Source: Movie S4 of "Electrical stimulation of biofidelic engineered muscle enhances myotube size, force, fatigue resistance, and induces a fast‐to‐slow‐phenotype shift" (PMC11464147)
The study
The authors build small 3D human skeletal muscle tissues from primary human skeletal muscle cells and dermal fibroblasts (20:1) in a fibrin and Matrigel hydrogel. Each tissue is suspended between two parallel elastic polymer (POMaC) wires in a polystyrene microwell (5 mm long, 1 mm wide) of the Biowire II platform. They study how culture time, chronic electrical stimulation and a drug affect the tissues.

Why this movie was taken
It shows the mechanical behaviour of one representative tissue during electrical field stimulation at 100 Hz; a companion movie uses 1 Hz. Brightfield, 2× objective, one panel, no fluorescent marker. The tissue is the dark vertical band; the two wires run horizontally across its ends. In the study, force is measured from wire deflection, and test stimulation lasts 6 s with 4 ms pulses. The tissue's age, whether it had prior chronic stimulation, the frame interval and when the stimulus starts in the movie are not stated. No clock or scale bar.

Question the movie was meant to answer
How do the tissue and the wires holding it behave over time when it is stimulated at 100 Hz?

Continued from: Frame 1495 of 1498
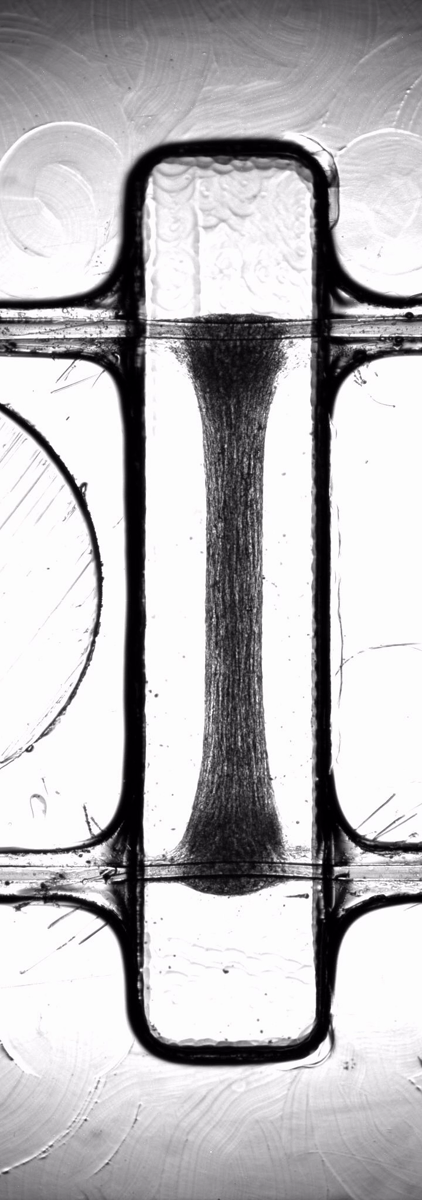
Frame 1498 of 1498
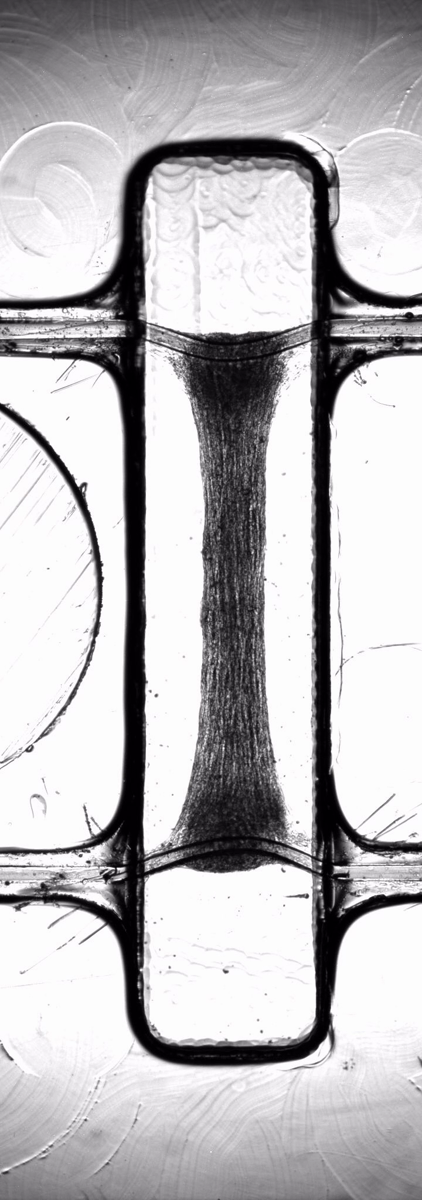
The muscle appears strongly contracted in the last image: both wires are bowed deeply inward, the cable is about 8% shorter than at rest, and its waist is about 9% thicker, as expected when myotubes shorten and bulge sideways.

This is probably not a second contraction, because the jump from rest to a deep bend is made in one distinct image, whereas the earlier pull needed dozens of frames and then crept to its peak. Myotubes whose calcium and crossbridges built force that slowly should not reach this bend almost at once. The texture also matches images from the slowly sagging part of the hold, around frames 490-505, almost as closely as those neighbours match each other, and much better than images of the rise at the same length. An out-of-sequence image from the tetanus is therefore most likely, although a gap in the recording followed by a new stimulus cannot be excluded without the frame timing. The caps stay seated and the striations continuous, but this image cannot be used as evidence that the myotubes recovered and contracted again.

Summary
Fused human myotubes, aligned in compacted matrix, pull on two elastic wires that act as artificial tendons. The tissue rested under passive tension until about frame 97. By frame 106 the myotubes were contracting together; they shortened the cable quickly, then ever more slowly, to a peak of about 8% near frame 316, with a thicker waist. The pull then sagged smoothly: shortening was about 7.7% at 535, 7.2% at 724 and 6.9% by 856, a loss of roughly 15%. Calcium presumably stayed high between pulses, so crossbridges kept cycling without visible relaxation, but with slowly falling force. From about frame 859 the wires recoiled fast, then crept through 1087 and were still drifting slightly at 1495, when the cable was about 0.4% shorter than at the start. Calcium reuptake and crossbridge detachment probably drove the fast release. If the pull matches the 6 s test, nine-tenths of the rise took about half a second, half of the release about a quarter of a second, and the tail several seconds. The last image, at 1498, returns abruptly to deep contraction, probably an out-of-sequence image from the hold.

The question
The movie answers clearly for overall behaviour: the tissue makes one smooth, sustained contraction, bends both wires inward, holds them with a slow sag and then lets them return nearly to their starting shape. Frames 97 and 106 bracket the onset, 118 to 316 show the rise, 316 to 856 the sagging hold, 859 to 1087 the main recoil, and 1087 to 1495 a very slow tail. It answers only partly for mechanism. The stimulus is unmarked, calcium is unseen, and the camera is probably too slow to follow a 100 Hz ripple, so fused tetanus is an inference. It is a strong one: in the companion 1 Hz movie of a different tissue, each twitch takes about 0.15 s to peak and about 0.7 s to fade, far longer than the 10 ms between pulses here, and similar human 3D muscle made from stem cells reaches its tetanic maximum by 20 Hz (PMC10656354). Force in newtons needs wire calibration, and the image at 1498 cannot count as a second contraction.

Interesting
1. The hold sags by about 15% although it looks flat by eye. Both wires straighten, and yielding polymer would bend them further, so the net pull really falls. I am confident of the sag, less of its cause: failing excitation at 100 Hz, less calcium release, weaker crossbridges or myotubes dropping out. The companion 100 Hz wire movie sags by only a few percent, so it may vary between tissues. Calcium imaging during trains at lower frequency or with different pulse strength would test it.

2. Relaxation has a fast phase and a tail that outlasts the movie. Slow SERCA uptake or myosin detachment could cause it, as could matrix and polymer creep. The companion 100 Hz wire movie shows the same two phases. Simultaneous calcium and deflection recording, partial SERCA inhibition, and mechanically releasing wires with a non-contracting tissue would separate these.

3. The lower wire bows at rest while the upper is almost straight, and its end of the cable moves further during contraction. The difference is about 1.7-fold at onset, 1.2-fold in the hold and under 1.1-fold at the end, so a fixed difference in wire compliance is not enough; mounting, drag or uneven shortening along the cable probably add to it. Calibrating each wire, then blocking myosin and finally removing the tissue, would separate cell traction, matrix tension and wire behaviour.

